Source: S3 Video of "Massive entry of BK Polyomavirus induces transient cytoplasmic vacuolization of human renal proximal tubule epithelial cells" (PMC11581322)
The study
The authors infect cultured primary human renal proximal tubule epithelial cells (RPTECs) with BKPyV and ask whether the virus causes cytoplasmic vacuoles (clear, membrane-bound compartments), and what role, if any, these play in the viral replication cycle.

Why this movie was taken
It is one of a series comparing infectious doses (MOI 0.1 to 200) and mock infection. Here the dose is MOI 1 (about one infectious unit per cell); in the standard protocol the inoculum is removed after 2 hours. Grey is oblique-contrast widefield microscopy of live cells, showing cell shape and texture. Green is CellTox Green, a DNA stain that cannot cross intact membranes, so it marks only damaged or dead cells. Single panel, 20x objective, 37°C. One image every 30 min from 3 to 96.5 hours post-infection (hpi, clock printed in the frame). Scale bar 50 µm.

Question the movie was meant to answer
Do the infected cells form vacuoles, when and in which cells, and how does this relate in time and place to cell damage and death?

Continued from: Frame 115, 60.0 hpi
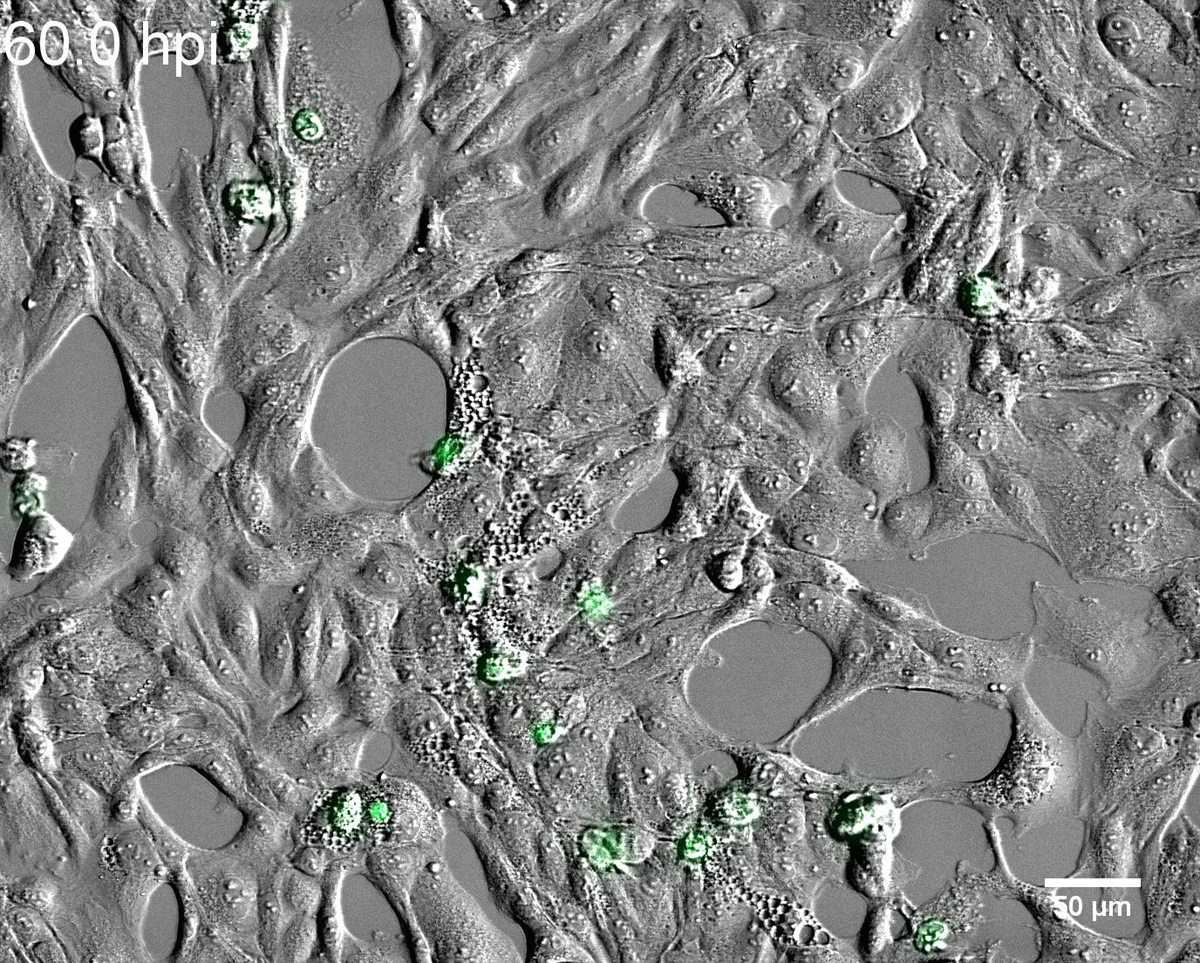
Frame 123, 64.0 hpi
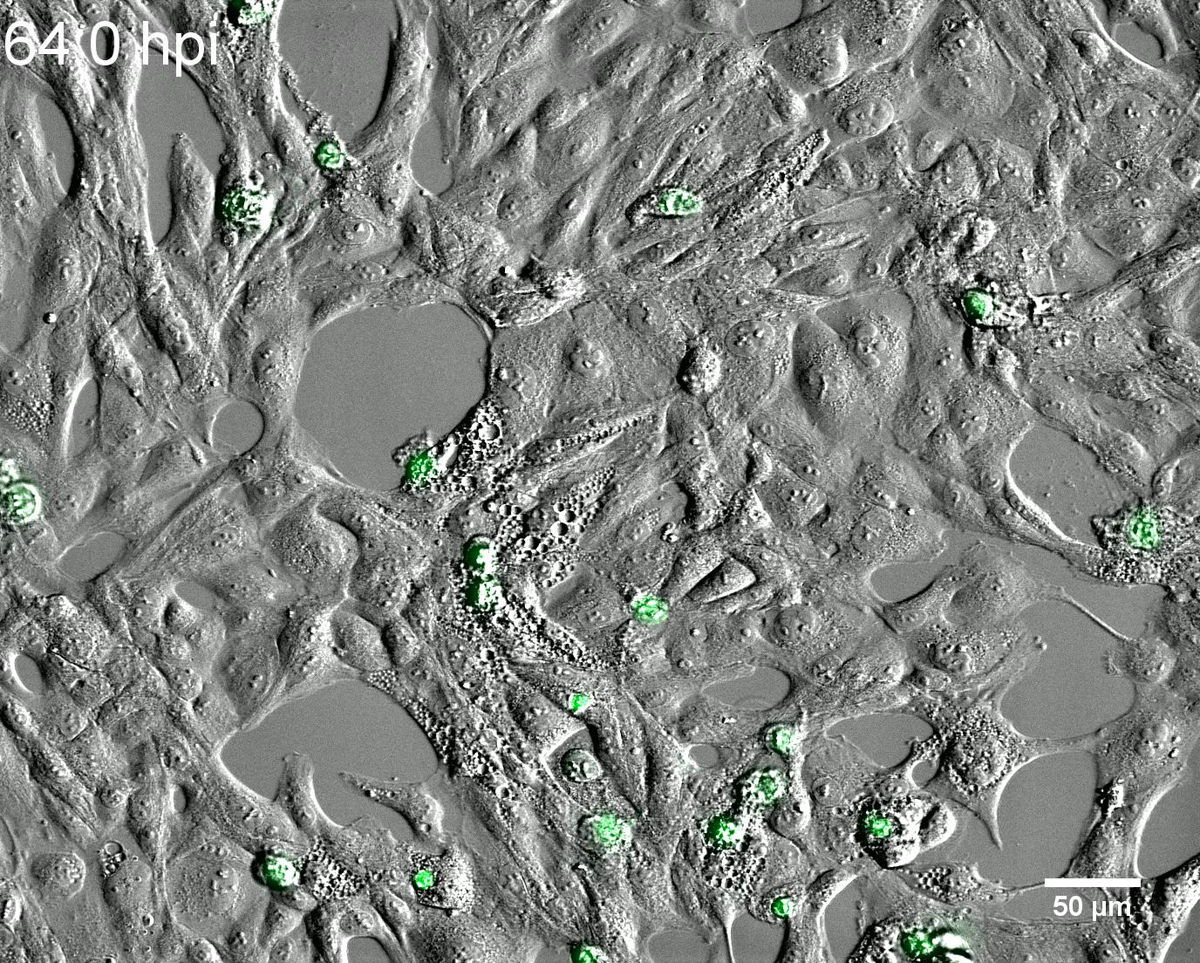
Vacuolated cells are persisting, moving and recruiting neighbours, but at least one of them now dies. In the patch left of centre, honeycombed, CellTox Green-negative cells elongate and curve past the stained bodies, so their cytoskeleton still works. Swelling of endolysosomes in response to virus or debris remains the likely cause.

In the lower patch, a cell whose nucleus is ringed by large vacuoles at 62 hpi loses all of its foam within 30 min: a compact stained nucleus then lies in the same place and a hole opens beside it. Heavy vacuolation therefore does not protect from death, and rupture or detachment can carry the vacuoles away.

The vesicle-filled cell by the upper gap, which I called an exception without a dead neighbour, probably was itself dying: a stained body occupies its place by 61.5 hpi. By 63.5–64 hpi an adjacent elongated cell is conspicuously vesicular, again death first.

Stained bodies rise from about 17 to 23. At the left edge, a cell rounds up before staining by 62 hpi. At lower left, the sheet tears open within two hours, probably through contractile tension, then cells extend into the gap. A transient bright pair nearby suggests division continues.

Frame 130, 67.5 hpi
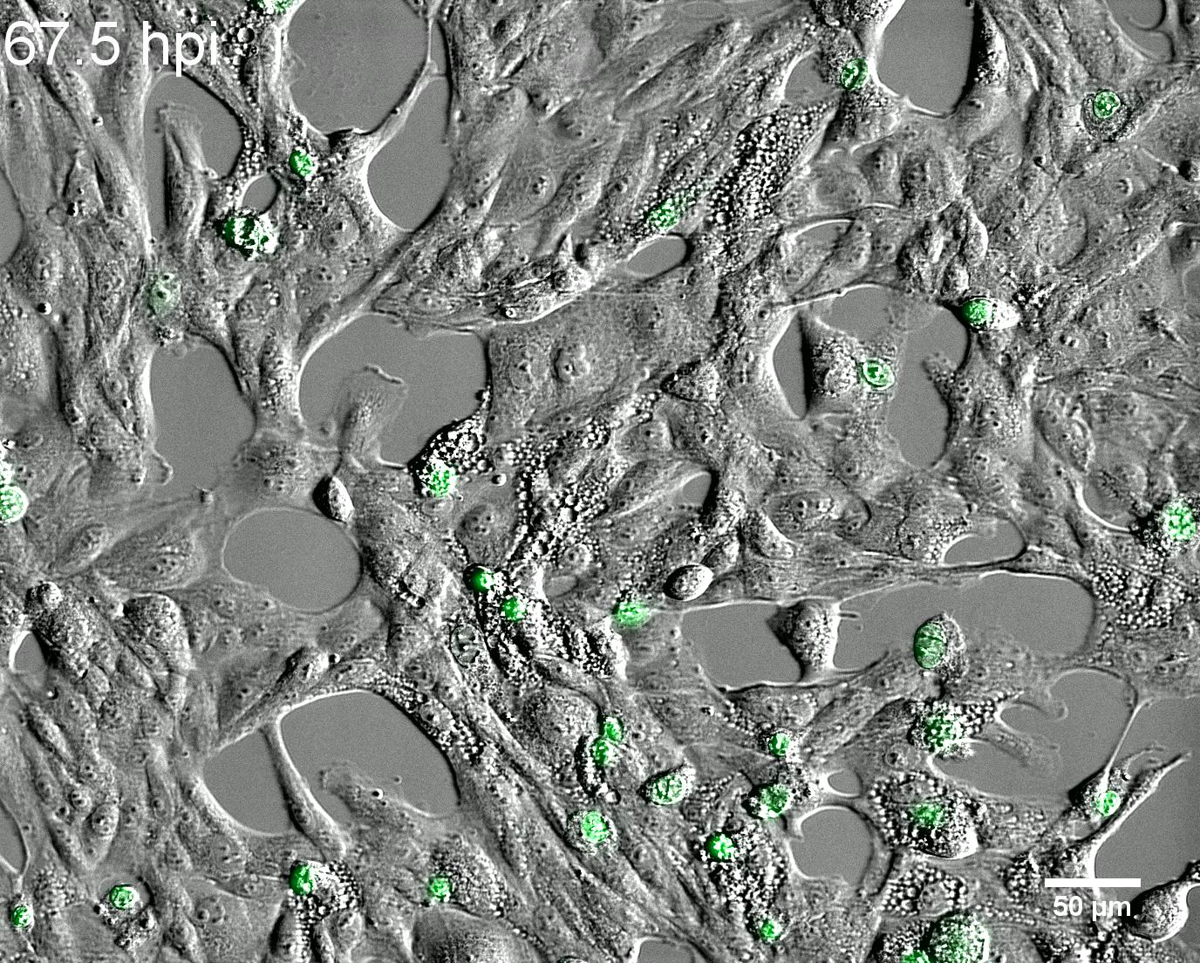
Cell loss accelerates, and new vacuolated patches mature around the dead. Stained bodies rise from about 23 to 33. In the upper sheet, the elongated vesicular cell seen at 64 hpi enlarges its vacuoles, and foam spreads alongside it. At the right edge, foamy cytoplasm becomes prominent below a body already stained at 64 hpi. This strengthens the spatial link to death and fits neighbours responding to released virus or debris, although the movie cannot identify the cargo.

Death takes several forms. In the lower sheet, a spread, unvacuolated cell blebs violently at 65 hpi and is stained 30 min later, as in apoptosis with secondary rupture. The vesicle-rich cell by the lower-right gap follows the same course: it is still flat at 65 hpi, a ball of blebs at 65.5 hpi and stained at 66 hpi. A broad cell right of centre, without large vacuoles, instead stains by 66.5 hpi while still attached, so rounding is not required.

The central foamy cells remain mostly unstained. Gaps open as cells die or retract, yet a survivor extends a lamellipodium into the central gap from 66.5 hpi.

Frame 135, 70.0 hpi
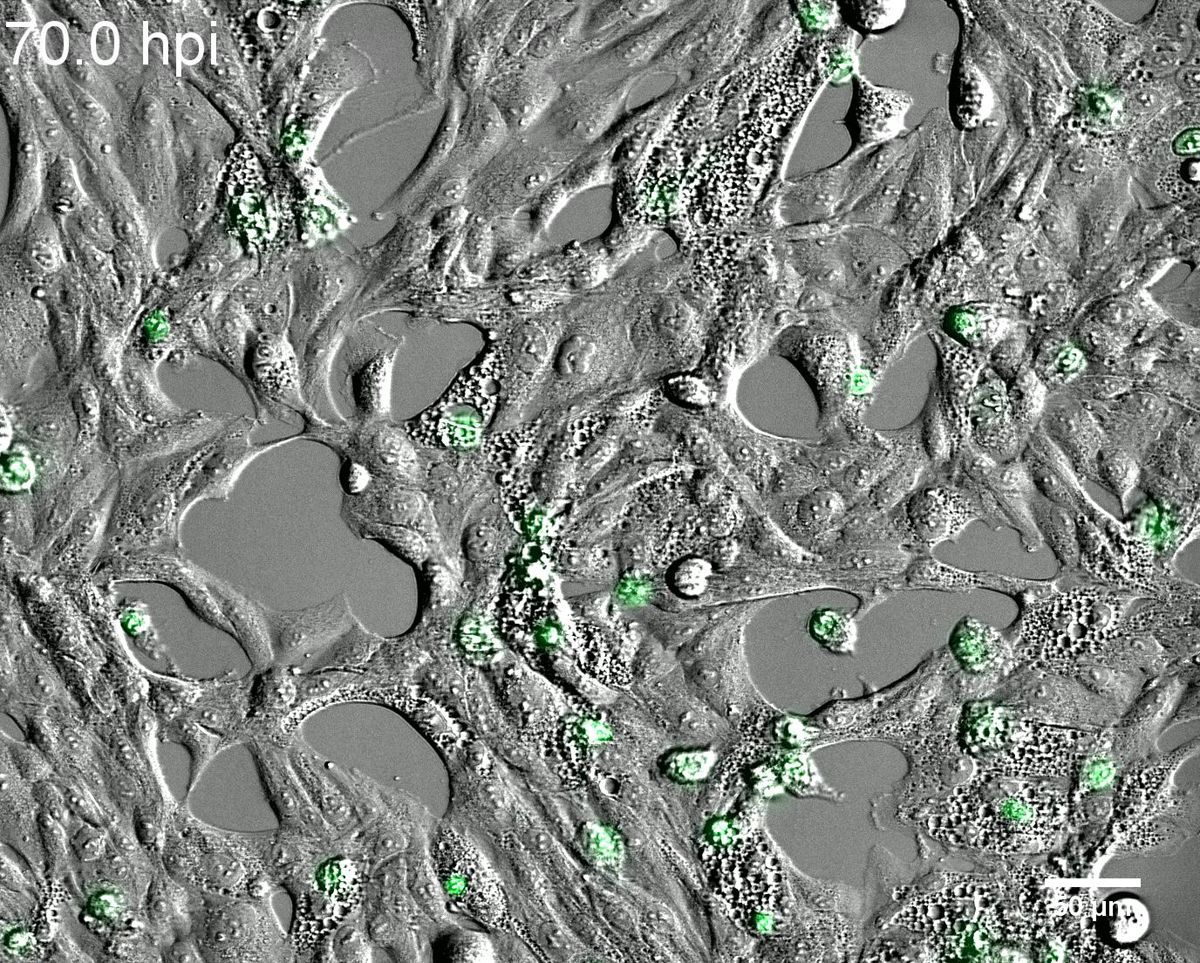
Vacuolated cells keep enlarging their territory while asynchronous membrane failure continues, bringing stained bodies from about 33 to 40. In the upper patch, the elongated foamy cells broaden into a fan of vacuoles by 70 hpi, and vesicles extend into cytoplasm below it. Foam around the stained body at lower right also broadens. Most of this foamy cytoplasm surrounds older dead cells, which still favours uptake of released virus or debris, although fusion of existing endolysosomes could enlarge it too.

The central patch behaves differently: its foamy strand narrows, and by 69.5 hpi a stained body lies within it. A vacuolated cell may have died there, but crowding could have moved older remains.

Vacuoles remain unnecessary for death. The granular cell bridging the lower-right gap rounds over an hour or so, then stains at 70 hpi. At left, a cell stains while embedded by 68.5 hpi and the sheet opens around it by 69 hpi, so loss of a cell probably releases local tension and tears the sheet.

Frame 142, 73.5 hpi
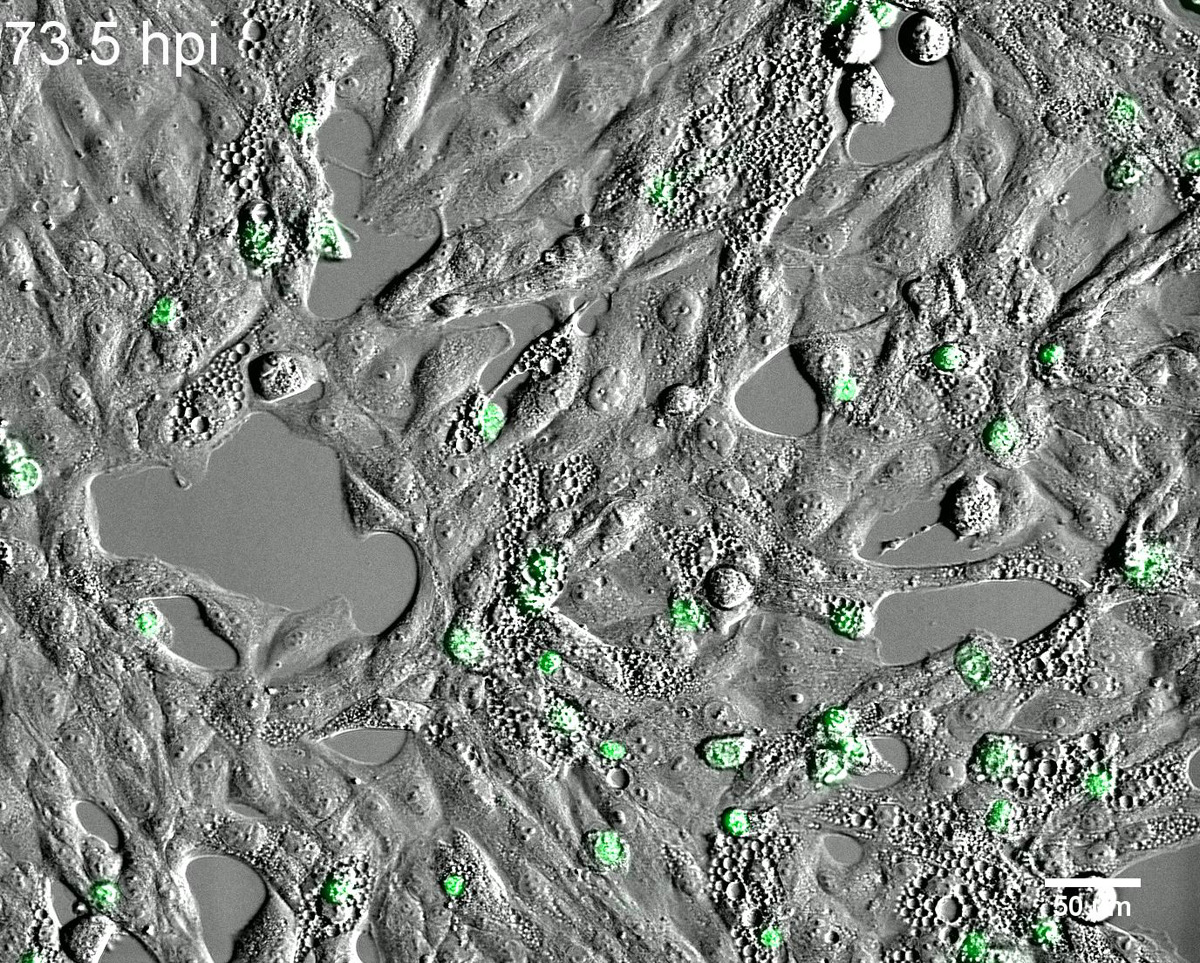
Vacuolation keeps spreading through living cells while new membrane failure slows: stained bodies rise only from about 40 to 42, against seven or so in the previous interval. In the upper fan, vacuoles swell into a more continuous honeycomb, and large vacuoles spread beside the stained remains at upper left and lower right. By 72 hpi the central foam broadens into a column above its dead bodies without new staining, so the narrowing I noted at 70 hpi was probably largely reversible contraction rather than loss of a vacuolated cell.

One foamy cell left of centre retracts from a CellTox Green-positive body around 71 hpi, leaving thin tethers and carrying vacuoles with it. This supports vacuoles belonging to living neighbours, which probably accumulate virus or debris in swelling endolysosomes.

Survivors reseal several holes, especially below centre and at lower right, while the large left gap widens. A few granular cells round up at gap edges but remain unstained, so their fate is open.

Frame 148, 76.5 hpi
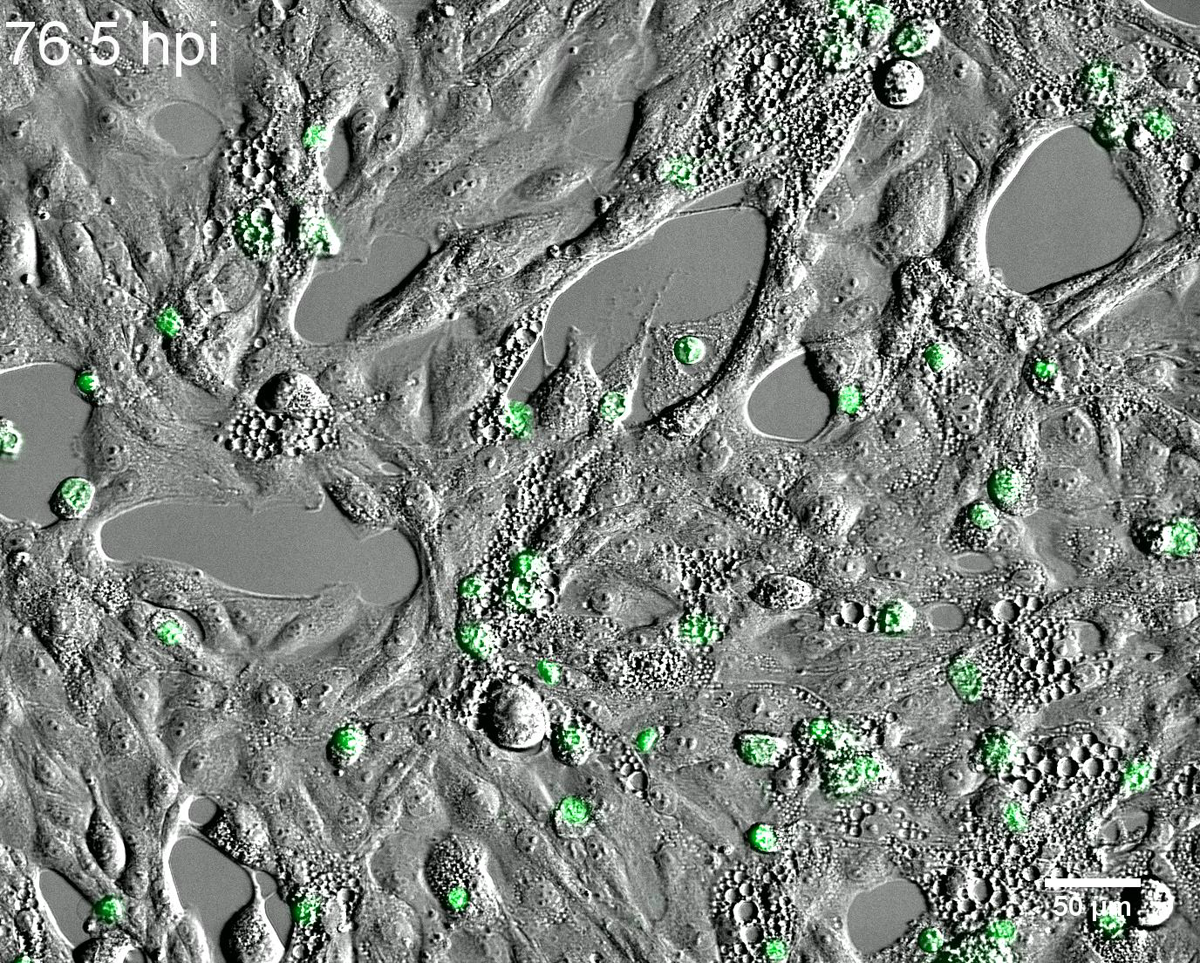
Membrane failure speeds up again: stained bodies rise from about 42 to 50, so the slowdown at 73.5 hpi was only a lull. The rounded granular cell in the right-of-centre gap stains by 74 hpi, and at least two rounded cells by the upper gap stain as well, so rounding is often a prelude to death. Above centre, two neighbouring cells stain by 75.5 hpi, one still flat and without large vacuoles. The sheet tears open there in the same half hour, probably because contractile surroundings pull away from failing anchors.

Vacuoles keep swelling around older remains. At lower right several now reach 11–12 µm, and foam also enlarges beside an unstained rounded cell at left. Growth to this size fits repeated endolysosome fusion plus fluid uptake.

Vacuolated cells are not all spared: a vesicular cell bridging the lower-left gap stains by 74.5 hpi, and a large cell rounds up in the central foam by 75.5 hpi, still unstained. Meanwhile, survivors close several gaps.

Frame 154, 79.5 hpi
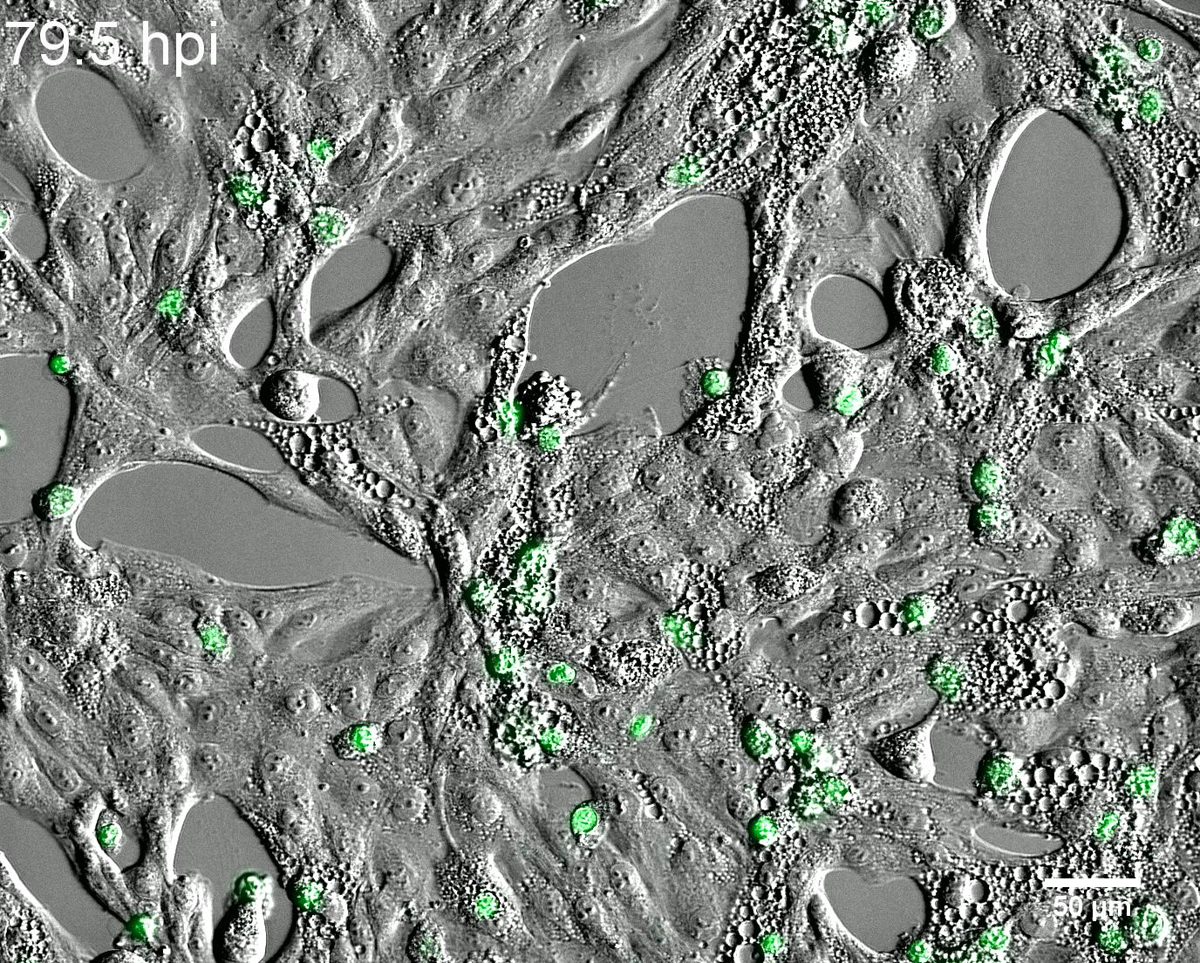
Dying cells are showing how quickly contraction turns into membrane failure, while vacuoles continue to spread through survivors. The large cell that rounded in the central foam blebs violently by 77 hpi and is a collapsed, stained body 30 min later, which fits apoptosis with rapid secondary rupture. At the upper central gap, a granular cell narrows over hours, then contracts into a blebbing ball by 79.5 hpi, still unstained. Such short-lived blebs resemble vacuoles, so only foam persisting in flat cells is secure evidence.

Left of centre, the smooth rounded cell separates from the foam beneath it, which stretches into a long, vacuole-filled strand. Those vacuoles therefore belong to a spread, unstained neighbour, which still fits swelling endolysosomes.

Stained bodies rise from about 50 to the mid-50s, including two cells bridging the lower-left gaps and the long-rounded cell at lower right. The sheet opens beside the ruptured central cell, then largely reseals, so survivors still migrate.

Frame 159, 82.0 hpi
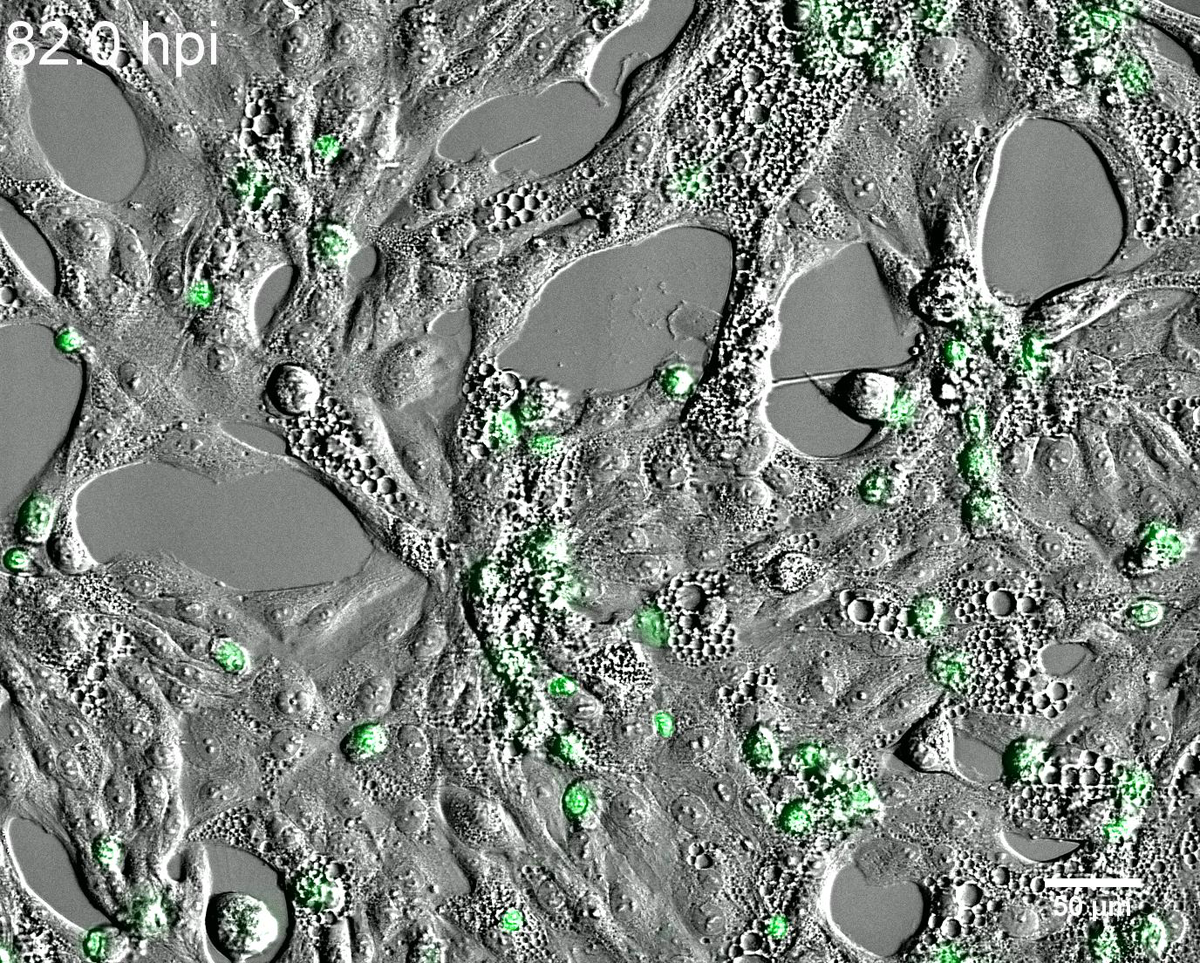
Vacuoles keep enlarging in living cells as the sheet tears and more membranes fail. In the upper fan and at lower right, flat, unstained cells carry coarser honeycomb, with single vacuoles near 15 µm at lower right, which fits continued fusion and fluid uptake by endolysosomes. One cell below the upper gap enlarges a cluster of clear vacuoles with no stained body touching it, so contact with a corpse is not strictly required; virus released into the medium could reach it.

Right of centre, the granular rounded cell becomes CellTox Green-positive by 80 hpi without visible violent blebbing, and a further body beside an older cluster to its right stains by 81.5 hpi. A rounded cell at the edge of the upper gap, unstained at 79.5 hpi, also stains by 80 hpi. Right of centre, the gap widens steadily and nearly merges with its neighbour, leaving a thin tether to a rounded, unstained cell. Another tear opens in the upper sheet between 81 and 81.5 hpi with no stained cell at its edge, so contractile tension can probably break the sheet without local membrane failure. Survivors still close the hole around the smooth rounded cell left of centre, which remains unstained.

